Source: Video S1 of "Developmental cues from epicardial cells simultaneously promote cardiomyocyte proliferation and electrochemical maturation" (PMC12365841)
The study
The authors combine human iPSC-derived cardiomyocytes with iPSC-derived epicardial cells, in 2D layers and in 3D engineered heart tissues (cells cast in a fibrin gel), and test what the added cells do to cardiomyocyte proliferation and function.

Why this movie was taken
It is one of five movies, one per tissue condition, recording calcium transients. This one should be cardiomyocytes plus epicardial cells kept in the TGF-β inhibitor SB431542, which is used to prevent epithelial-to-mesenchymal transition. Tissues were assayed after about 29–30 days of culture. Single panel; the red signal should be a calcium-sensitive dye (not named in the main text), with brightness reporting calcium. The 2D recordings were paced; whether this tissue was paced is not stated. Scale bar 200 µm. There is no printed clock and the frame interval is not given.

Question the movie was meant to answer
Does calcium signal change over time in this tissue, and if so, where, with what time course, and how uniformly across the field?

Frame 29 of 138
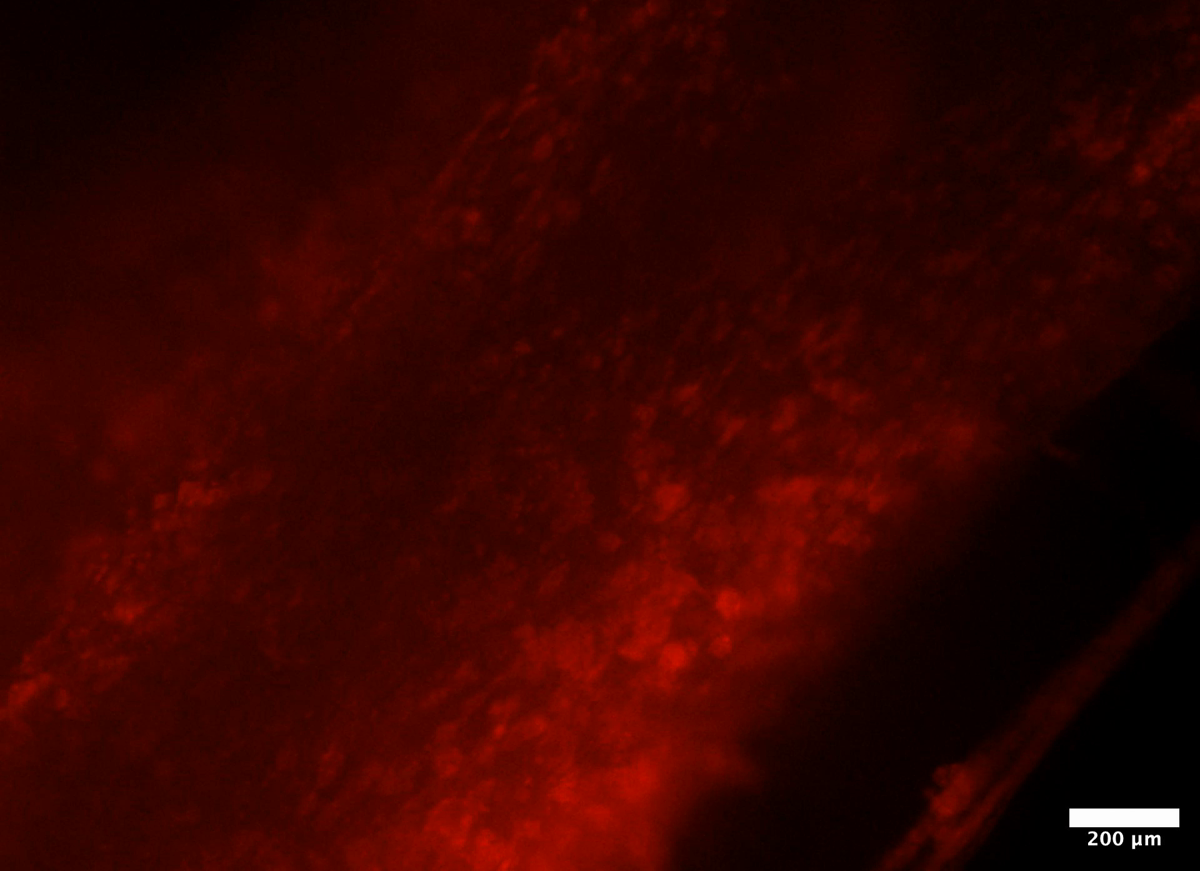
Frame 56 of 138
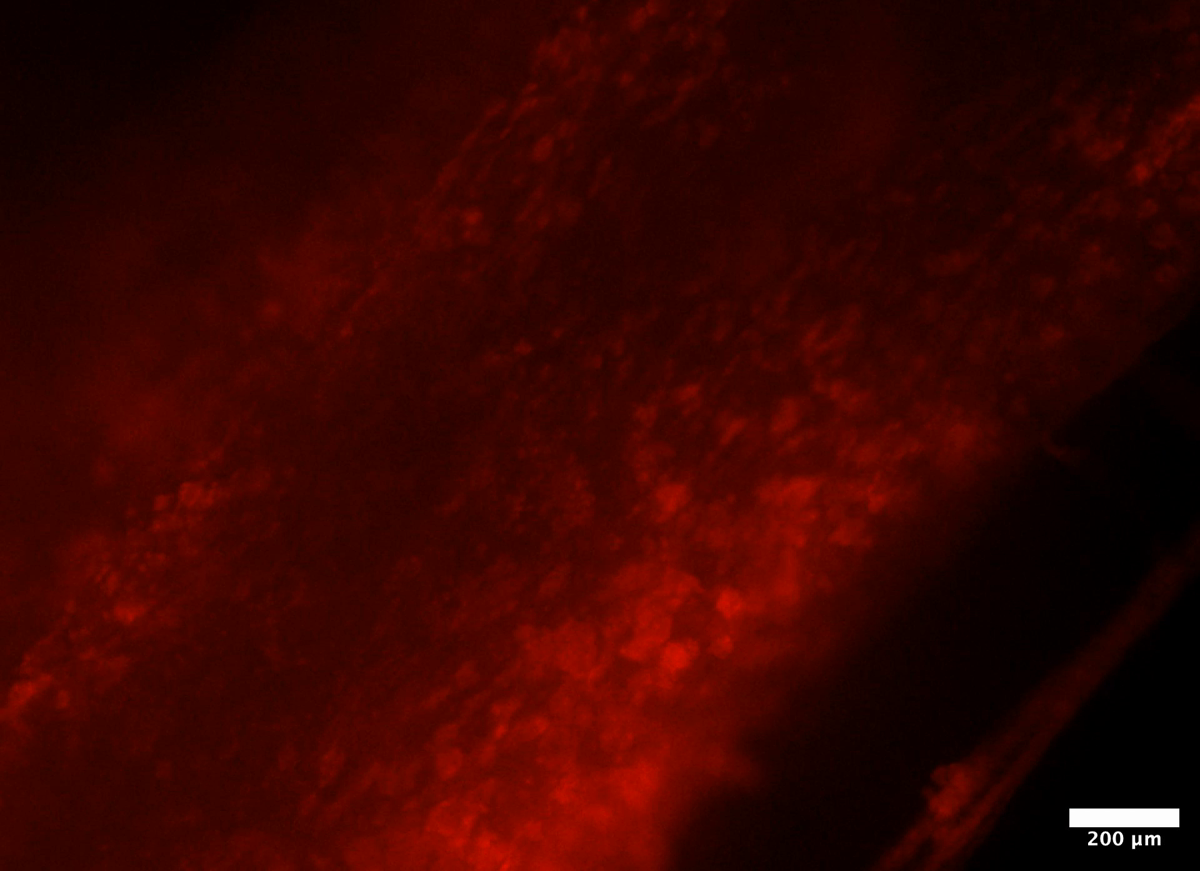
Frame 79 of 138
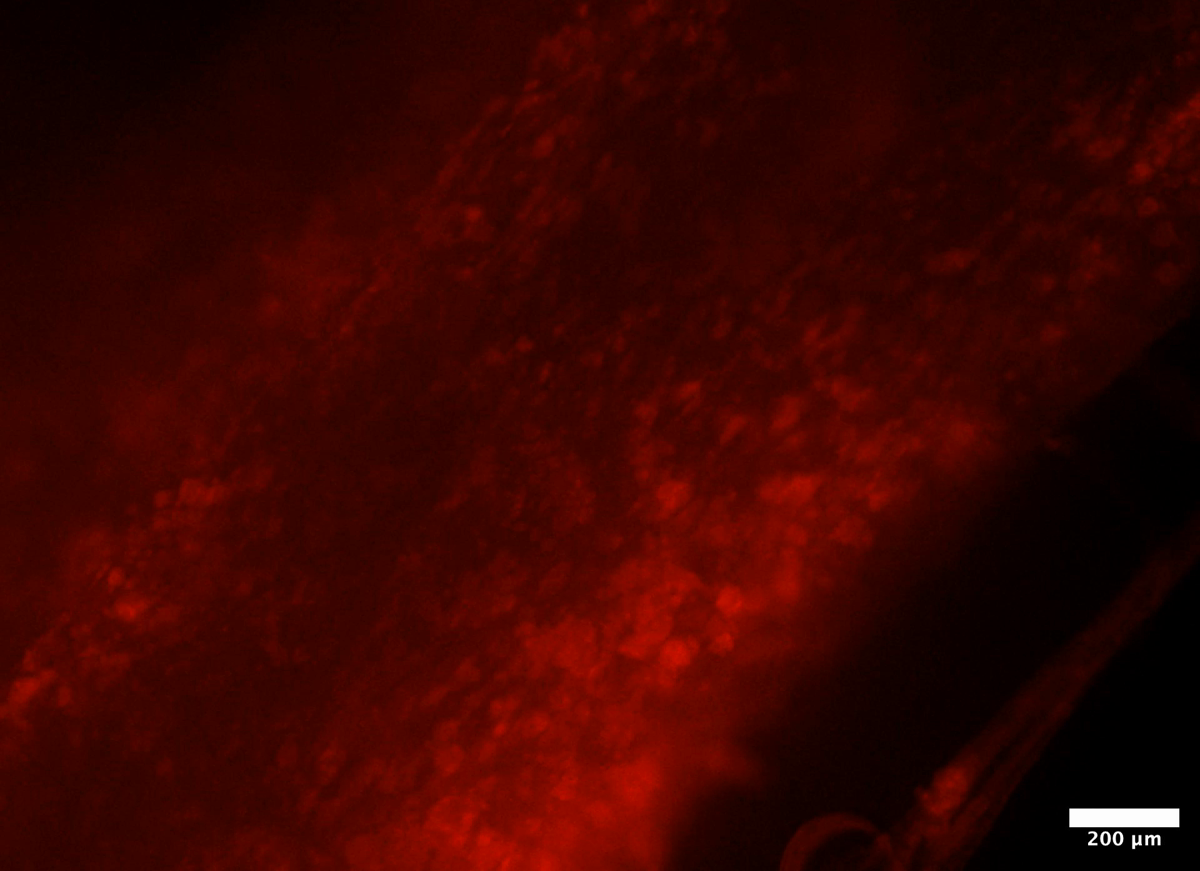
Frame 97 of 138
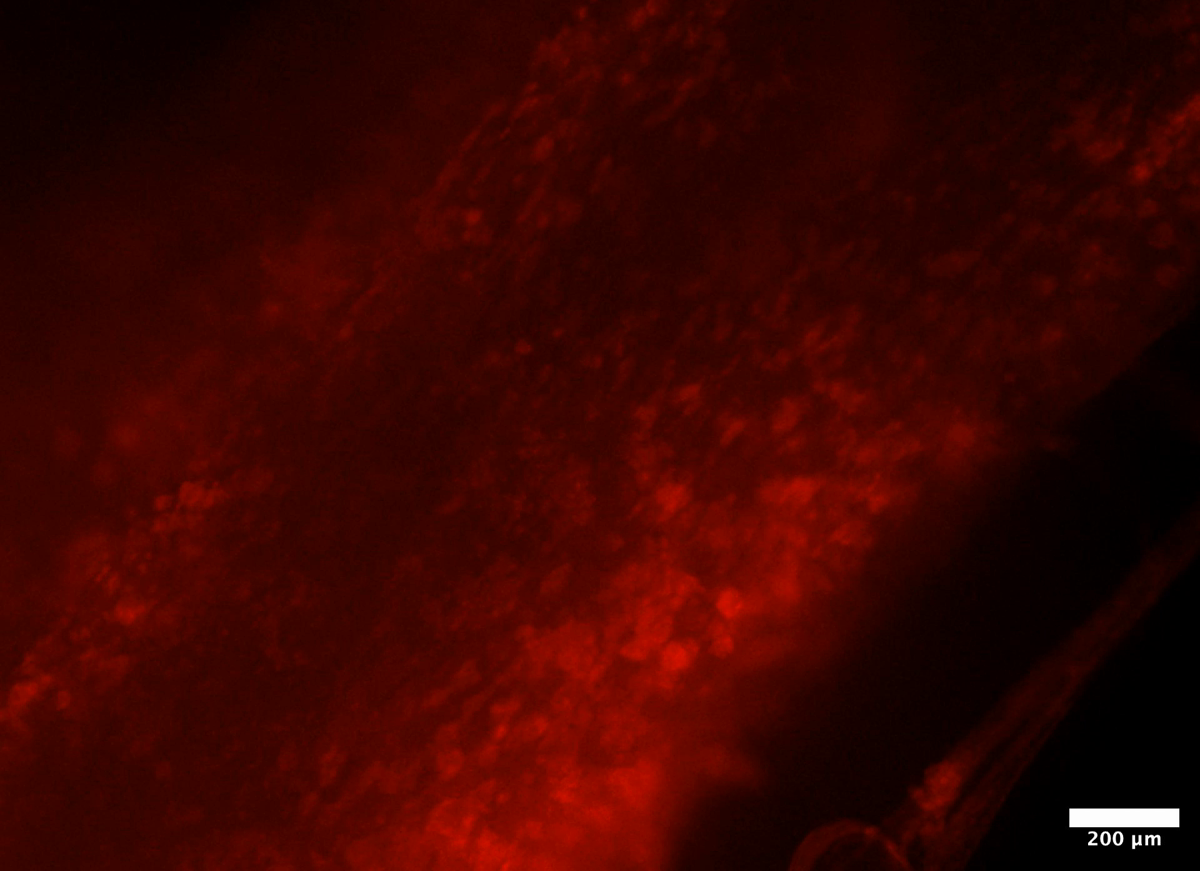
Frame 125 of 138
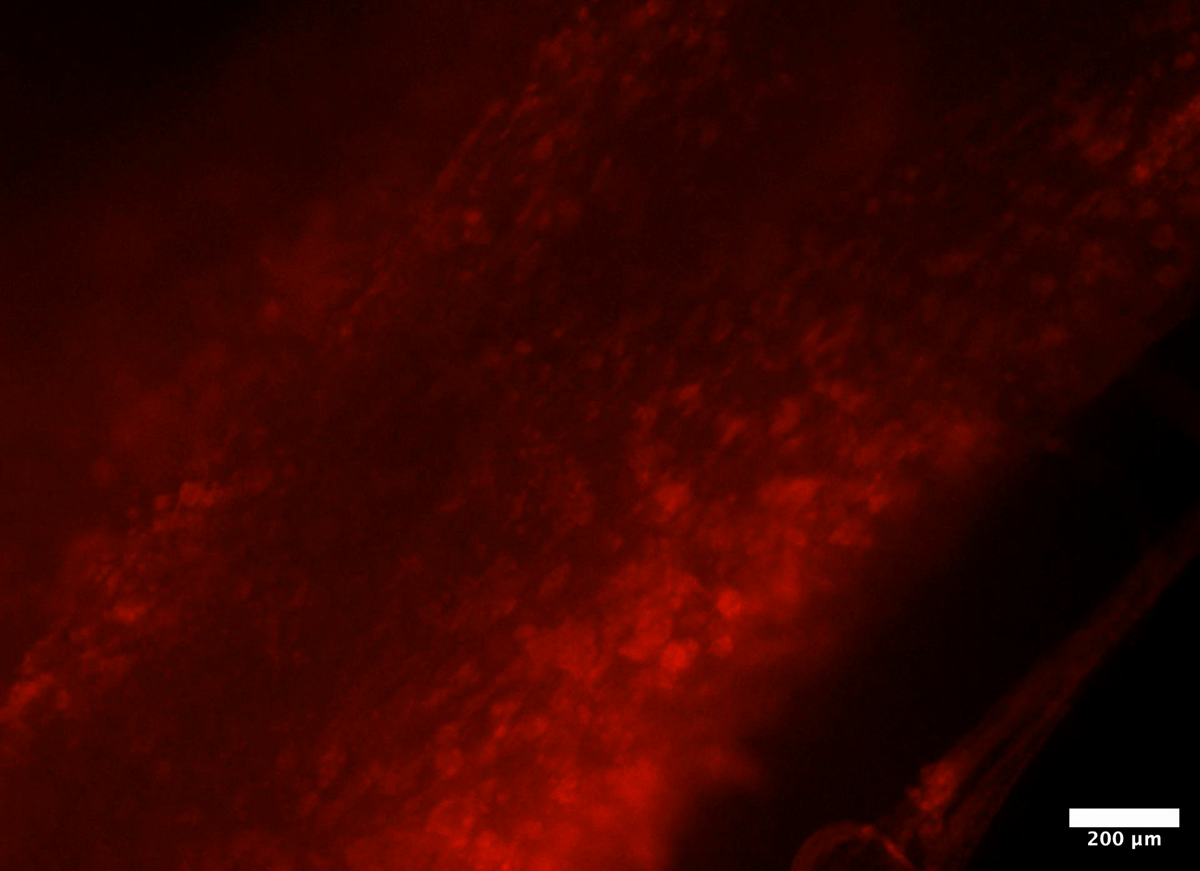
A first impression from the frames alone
Side strand gives way within one frame during a calcium peak. The strand holds its shape for 67 frames, then rearranges between frames 67 and 68. The kymograph shows an abrupt step: the branch nearest the main tissue leaves the sampled line and the cluster is displaced. This is too fast for migration or remodelling and fits release of stored tension by a slipped or broken branch. The event falls near a calcium peak of the main tissue, when contractile pull may be high, but one event cannot show that the beat triggered it. Such a failure could matter for force or movement readouts in fibrin-based heart tissues.

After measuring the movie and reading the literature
A stray tissue strand suddenly lets go
In one movie, a thin strand beside a beating lab-grown heart tissue jumps within about a seventh of a second and part of it appears to go slack and arch, while the main tissue keeps beating; what made it let go was not seen.

What cannot be tested comes first: the point of failure is out of view, and the file holds no tension, depth or flow measurement. The event is seen; its cause is inferred.

Engineered heart tissues shrink onto posts and carry tension, so loose side strands may slip or tear (established knowledge). In 1 strand of 1 tissue, the inner lower branch vanishes between frames 67 and 68, the cell cluster shifts, and an arch appears. A tile scan picks out the strand at this pair of frames and little else. It is not an edit: the beat keeps its period and phase across the join, and adding one missing frame makes the fit four times worse. It is not a knock or refocus of the field, because the main tissue's edge stays within its beat range.

The first reading needs one correction. The strand had been drifting inward, about 5 um over 67 frames. At the step its middle kicked outward 14 um for one frame while its upper part moved 13 um inward within four frames. The step and settling suit release of tension by a tear or slipped anchor, which I put at 0.7; displacement by fluid or handling is the main rival. The earlier drift is not evidence for slow failure: it did not accelerate, and similar drift continued late in the movie.

At 7 frames/s and 1 Hz pacing the step took at most about 0.14 s. It fell at peak calcium, on a contracted plateau that fills about half of each beat. One other movie of four, mmc4 (tri-culture by file order), shows three abrupt steps of edge pieces, at 61/62, 70/71 and 75/76. Of all four steps, two are at or near peak calcium and two near the trough or early upstroke, so triggering by the beat is not supported. The other three movies gave no comparable step, though few free strands are in view.

In the text, Methods and Figures 6 and 7 examined, the paper does not mention the event; supplementary figures were read as text only. It reports no detectable twitch force in SB431542 tissues, measured later on separate needles, so a link from this strand to its force data is untested. Main-tissue calcium and motion change little after the step.

The nearest paper opened, PMC7181791, reports tension-induced tears in cardiac tissues with epicardial cells. What remains new is a frame-by-frame record of one side strand letting go: a caution for choosing regions near tissue edges, of modest interest.

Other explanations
1. Splice or dropped frames (0.01): beat phase continuous; one inserted frame worsens the fit four-fold.
2. Stage knock or whole-field refocus (0.02): tissue edge and other regions keep their beat range. In mmc4 the central field step is 2.9, 4.6 and 2.1 px at 61/62, 70/71 and 75/76, inside its usual 1.4-5.7 px.
3. Fluid flow, bubble or handling moving a loose strand (0.2): the strand lies free in the bath and was already drifting; in mmc4 the flap leaves as a blurred ghost, as a drifting fragment would. Against: sudden, confined, and a lasting arch. No flow test exists.
4. Local focal change without release (0.05 alone): the arch's right limb comes into focus over frames 72-90, but the straight branch is removed in one frame.
5. Active contraction by strand cells (0.02): not repeated in the other roughly 19 beats. Strand calcium cannot be separated from scattered light, as the empty gap pulses similarly.

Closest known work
Nearest opened: PMC7181791 (passages read), cardiac micro-rings with hPSC-derived epicardial cells. Same: cardiomyocytes plus epicardial cells around PDMS anchors; tissue failures rose at 20% and 33% epicardial cells, and all 33% tissues failed by 'tension-induced tears'. Different: collagen, whole-tissue failure, no frame-by-frame event in the passages read. Left as new: only the frame-by-frame record of one side strand in fibrin.
PMC9662801 (passages read): laser injury lowers resting tension by 80 uN in cardiac microtissues; induced and measured, not spontaneous.
PMC3197640 (passages read): fibrin EHT method with aprotinin and tranexamic acid; my terms found no tear event.
PMC7203149 (keyword search): no match.
PMC10366990 (abstract only): recoil after laser cuts in fly embryos.

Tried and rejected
First script failed on a missing module; a second stopped on an unsupported argument after the phase test. Phase-correlation tracking of the strand was dropped because it is poorly defined along the strand and scattered light pulses; edge profiles and templates replaced it.
Measurements against the reading: drift before the step does not accelerate and continues after; 2 of 4 steps are near the calcium trough; in mmc4 the simple corner difference at 61/62 (9.4) is no larger than several earlier frames (8.6-10.1), although the fragment's edge does move lastingly from 33 to 46 px and the tile scan flags it (z = 194).
Consequences for the main tissue: calcium amplitude 0.27 before, 0.24 after; left-region motion 3.9/2.8 px before, 3.65/2.9 px after. These small falls were not tested and cannot be attributed to the strand.
Whether 25% EPC promotes tearing cannot be tested with one movie per condition.

